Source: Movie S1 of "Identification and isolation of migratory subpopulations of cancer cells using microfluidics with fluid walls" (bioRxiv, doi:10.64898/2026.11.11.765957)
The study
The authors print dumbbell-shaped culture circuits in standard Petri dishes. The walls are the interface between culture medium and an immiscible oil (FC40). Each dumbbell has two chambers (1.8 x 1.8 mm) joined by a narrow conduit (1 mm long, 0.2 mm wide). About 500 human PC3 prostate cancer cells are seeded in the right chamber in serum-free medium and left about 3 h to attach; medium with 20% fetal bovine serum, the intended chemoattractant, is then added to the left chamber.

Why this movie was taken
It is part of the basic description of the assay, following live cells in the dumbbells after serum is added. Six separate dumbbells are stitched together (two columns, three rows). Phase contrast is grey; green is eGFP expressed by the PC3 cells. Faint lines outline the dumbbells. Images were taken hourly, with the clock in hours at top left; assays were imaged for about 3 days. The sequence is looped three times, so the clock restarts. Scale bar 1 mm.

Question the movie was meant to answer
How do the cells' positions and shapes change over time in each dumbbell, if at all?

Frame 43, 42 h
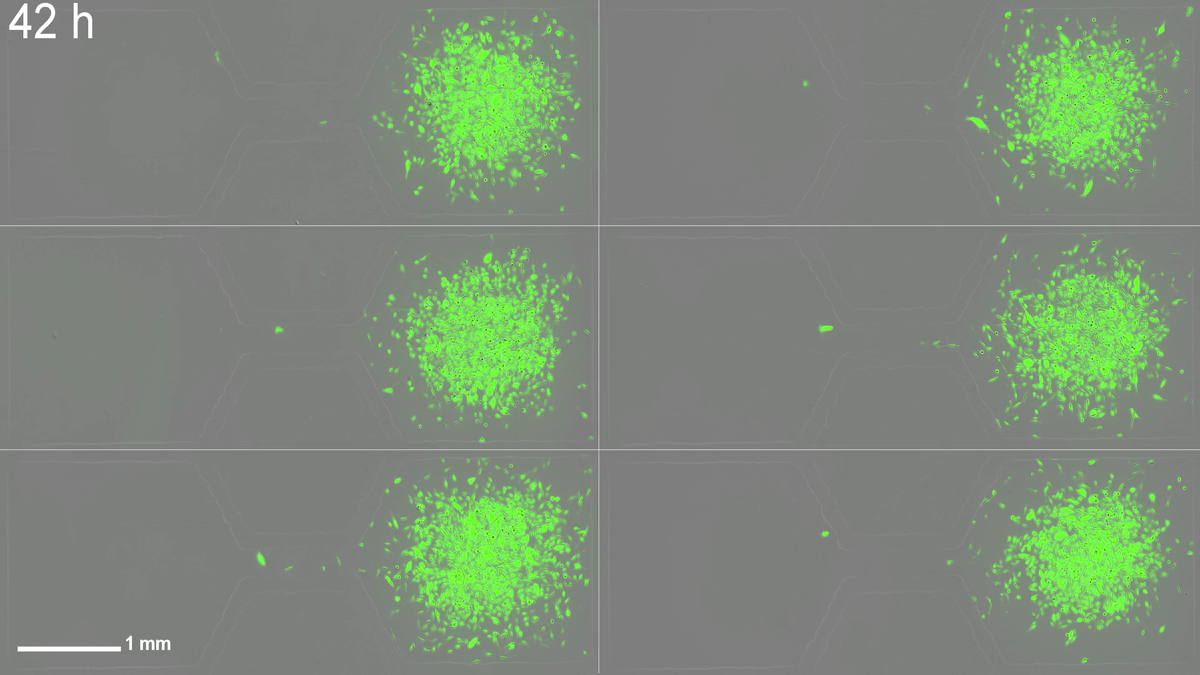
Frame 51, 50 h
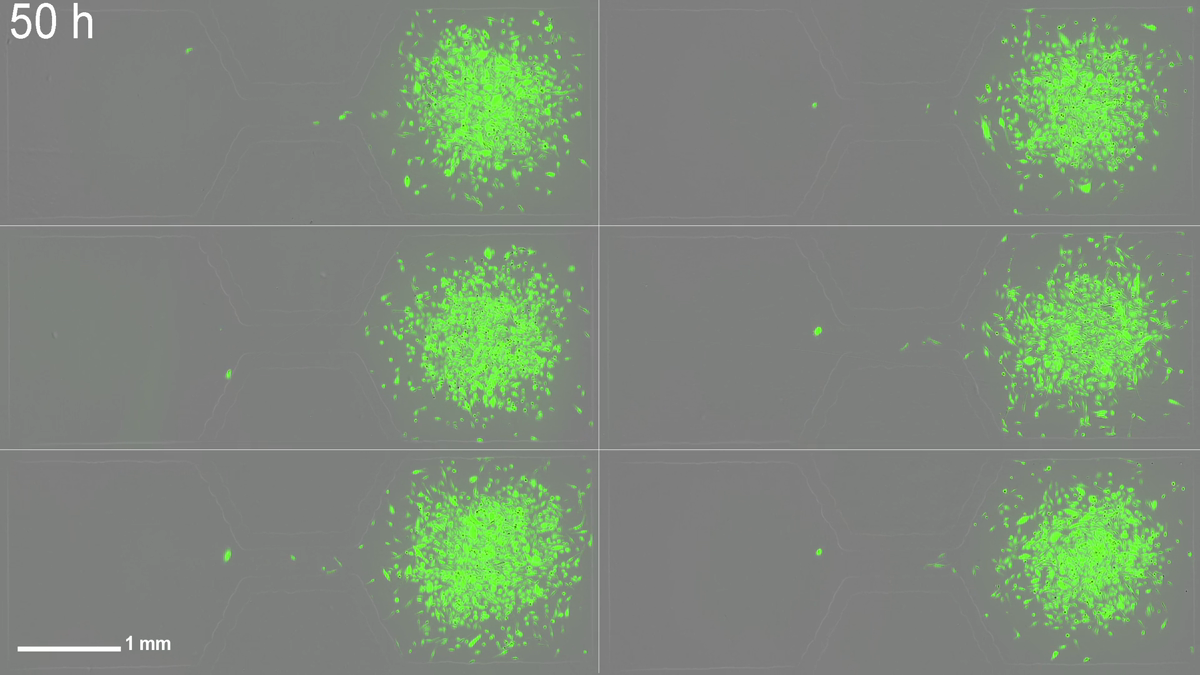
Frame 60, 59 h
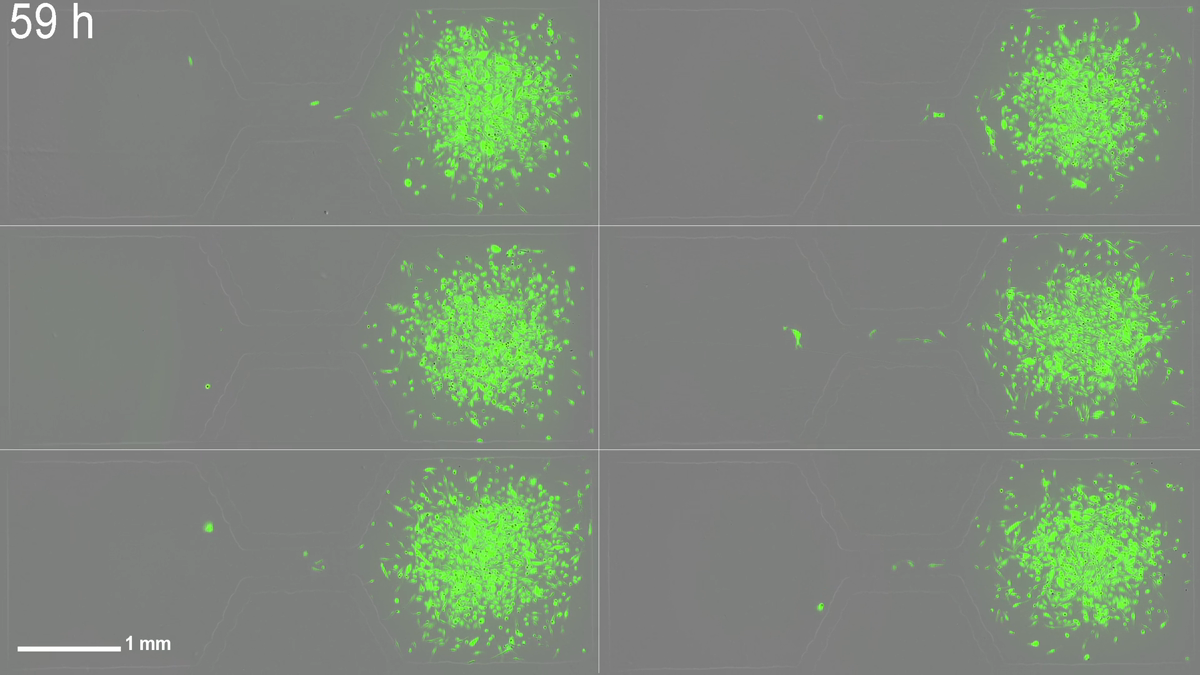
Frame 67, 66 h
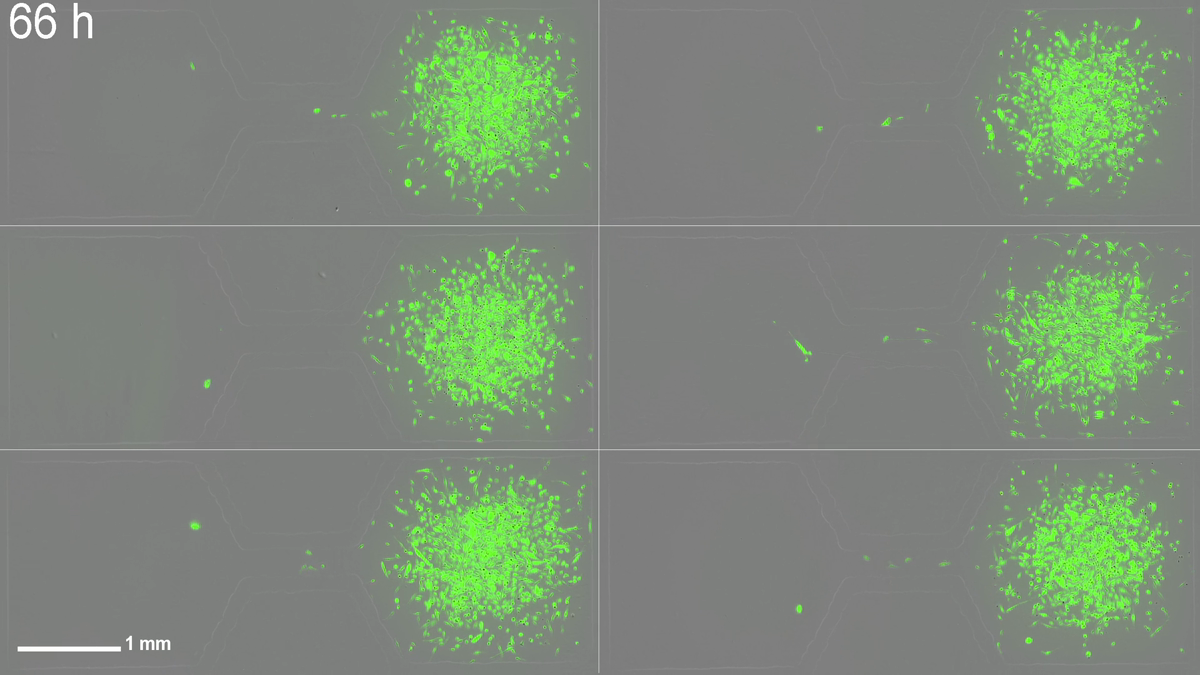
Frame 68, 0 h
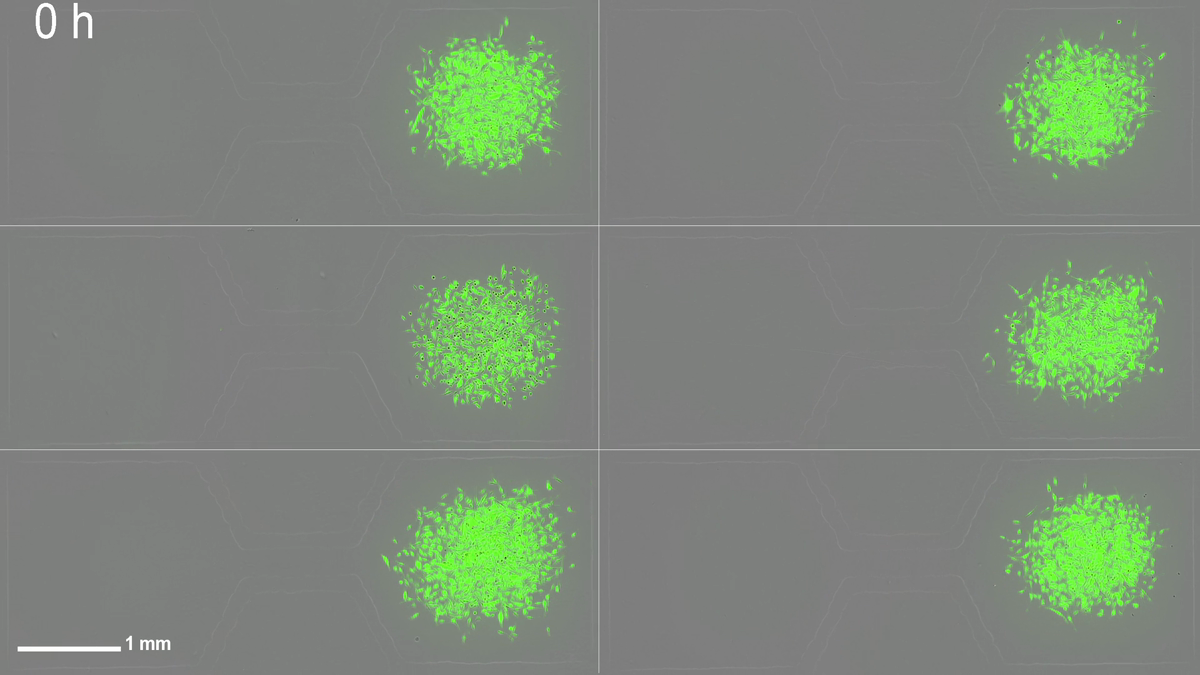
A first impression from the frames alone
Near-simultaneous arrest of patch cells while some conduit cells keep crawling. Seen: edge cells shift about 20 µm/h before 40 h, 5-16 µm/h in the 42-50 h interval and 3-7 µm/h or less afterwards, with outlines held for hours, while the bright top-right cell in the conduit still makes about 70 µm/h at 59-66 h. Edge cells have free substrate in front of them, so simple jamming does not explain why they stop. Inference: a density-dependent change in a small closed volume (nutrient depletion, acid, waste or a secreted inhibitor) that is strongest near the patch; fading serum or phototoxicity are alternatives.

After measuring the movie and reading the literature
Crowded cancer cells stop crawling after two days
In all six tiny culture chambers filmed, the crowded prostate cancer cells nearly stop crawling by about two days, while escaped cells are still moving in five of the six; spent medium is the likeliest cause but was not tested.

The cause was not tested: no available movie or figure varies medium, volume or density while following speed, and no independent dumbbell could be measured, because S2, S3 and S6 repeat four of the six already in Movie S1. S4, the remaining possibility, failed its positive control and showed no slowing in its middle dumbbell.

What is seen is that PC3 cells in 6 of 6 seeded patches nearly stop. Hour-to-hour change in the patch falls 2.7- to 7.4-fold between 24-30 h and 54-60 h, well above codec noise from the second loop. Isolated rim cells drop from 15-24 um/h to 2-6 um/h, with half-times from 41 h (bottom left) to 50 h (top right). Dense core and sparse rim stop within about three hours of each other in both dumbbells tested, so crowding is not enough. Isolated cells become rounder in the same two.

The contrast with escaped cells is weaker than the first reader thought. Lead cells still crawl above 20 um/h at 58-66 h in 4 of 6, but 5 of 6 are slower than at 20-40 h and two stop beyond the conduit. Outside cells remain clearly faster than rim cells in 5 of 6. In the magnified dumbbells conduit cells kept about 54-70% of their earlier speed and chamber-rest cells about 16-24%, on few conduit links. Conduit numbers continue to rise in 4 of 6 after 44 h, so I withdraw any claim that escape ends with the arrest.

The best explanation, at about even odds, is spent or fouled medium: about 500 unfed cells in about 150 nL, a shared stop across core and rim, and population decline at that volume in Fig S7. Against it, arrest time does not track patch area significantly (rho -0.64, p=0.17, n=6), the second dumbbell to stop has among the least area, and Fig S7's larger volume also raises the conduit. Selection with general slowing, serum lack and light dose remain open; oxygen lack is unlikely under FC40.

The paper does not report the arrest in what I read; Figs 3-6, S5, S6 and S7 were checked. It does say small volume limits proliferation. Glucose withdrawal is already known to slow breast cancer cells (PMC9345370). What is left is a timing in six dumbbells and a caution that 'non-migratory' cells may include cells stopped by their surroundings. Exchanging the right-chamber medium at 50 h, with and without serum, would decide it.

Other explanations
Selection of motile cells plus a general slowing with time, about 20%: leads were fast from the start and 5 of 6 slow as well, so the contrast may be a higher starting speed. Against: chamber-rest cells keep about 16-24% of their 30-40 h speed while conduit cells keep about 54-70% in MR and BR, on few conduit links.
Lack of serum in the right chamber, about 15%: fits position; Fig S6 shows BSA held on the left at 3 d and a gradient calculated to last about 9 d. Against: patch cells crawl normally for 40 h in it, so a delayed effect is needed.
Light dose or time on stage, about 8%: cannot be excluded since escaped cells also slow. Against: half-times 9 h apart and 4 of 6 leads still moving; Fig S7 reports entries and totals, not speed, under the same hourly imaging.
Oxygen lack, under 5%: FC40 has high oxygen solubility and diffusivity.
Evaporation or osmolarity, under 5%: water solubility in FC40 about 7 ppm; not measured.
Jamming alone, under 3%: free rim cells stop with the core.
Codec or repeated frames: excluded. Dumbbells may come from different dishes or days, so clock offsets may explain part of the 9 h spread.

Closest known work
Nearest: PMC9345370 (opened, passages): removing glucose strongly lowers breast cancer cell motility; glucose or lactate restores it. Same: fuel loss slows cancer cells. Differs: imposed by medium swap in wound assays, other cells. Left as new here: only the timing (half-times 41-50 h, 6 of 6) and the contrast with escaped cells in one circuit, cause unproven.
PMC8981459 (opened, passages): under-oil culture; volume changes nutrients and metabolites, long cultures need medium changes. No motility arrest seen in those passages.
PMC11198392 (opened, passages): fluid-wall dumbbells, neurons, half the medium changed every 48 h. No arrest seen.
PMC7709972 (opened, passages): continuous feeding of fluid-wall chambers. No arrest seen.
PMC7753121 (title and abstract opening only): lactic acidosis and motility arrest in T cells; a lead, not a test.

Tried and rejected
Closing escape window: rejected, conduit counts rise from 40-44 to 60-66 h in TL 1.0 to 2.4, TR 1.0 to 2.1, MR 2.4 to 3.3, BR 0.8 to 3.6; not in ML or BL. Escaped cells exempt: rejected, 5 of 6 leads slow and 2 stop. Density sets the time: direction right, not significant. Graded arrest along the patch: left-facing cells are faster late in 4 dumbbells but mostly also early. S4 as extra dumbbells: positive control failed, discarded. S2, S3, S6 as repeats: same dumbbells. Mass death: green area does not fall and dark pixels do not rise consistently (MR 17 to 14, BR 16 to 29), but dying and quiescent cells cannot be separated. Drift and codec: controlled. Not possible: speed at other volumes, densities, no serum or after medium exchange. Literature searches covered titles and abstracts only.

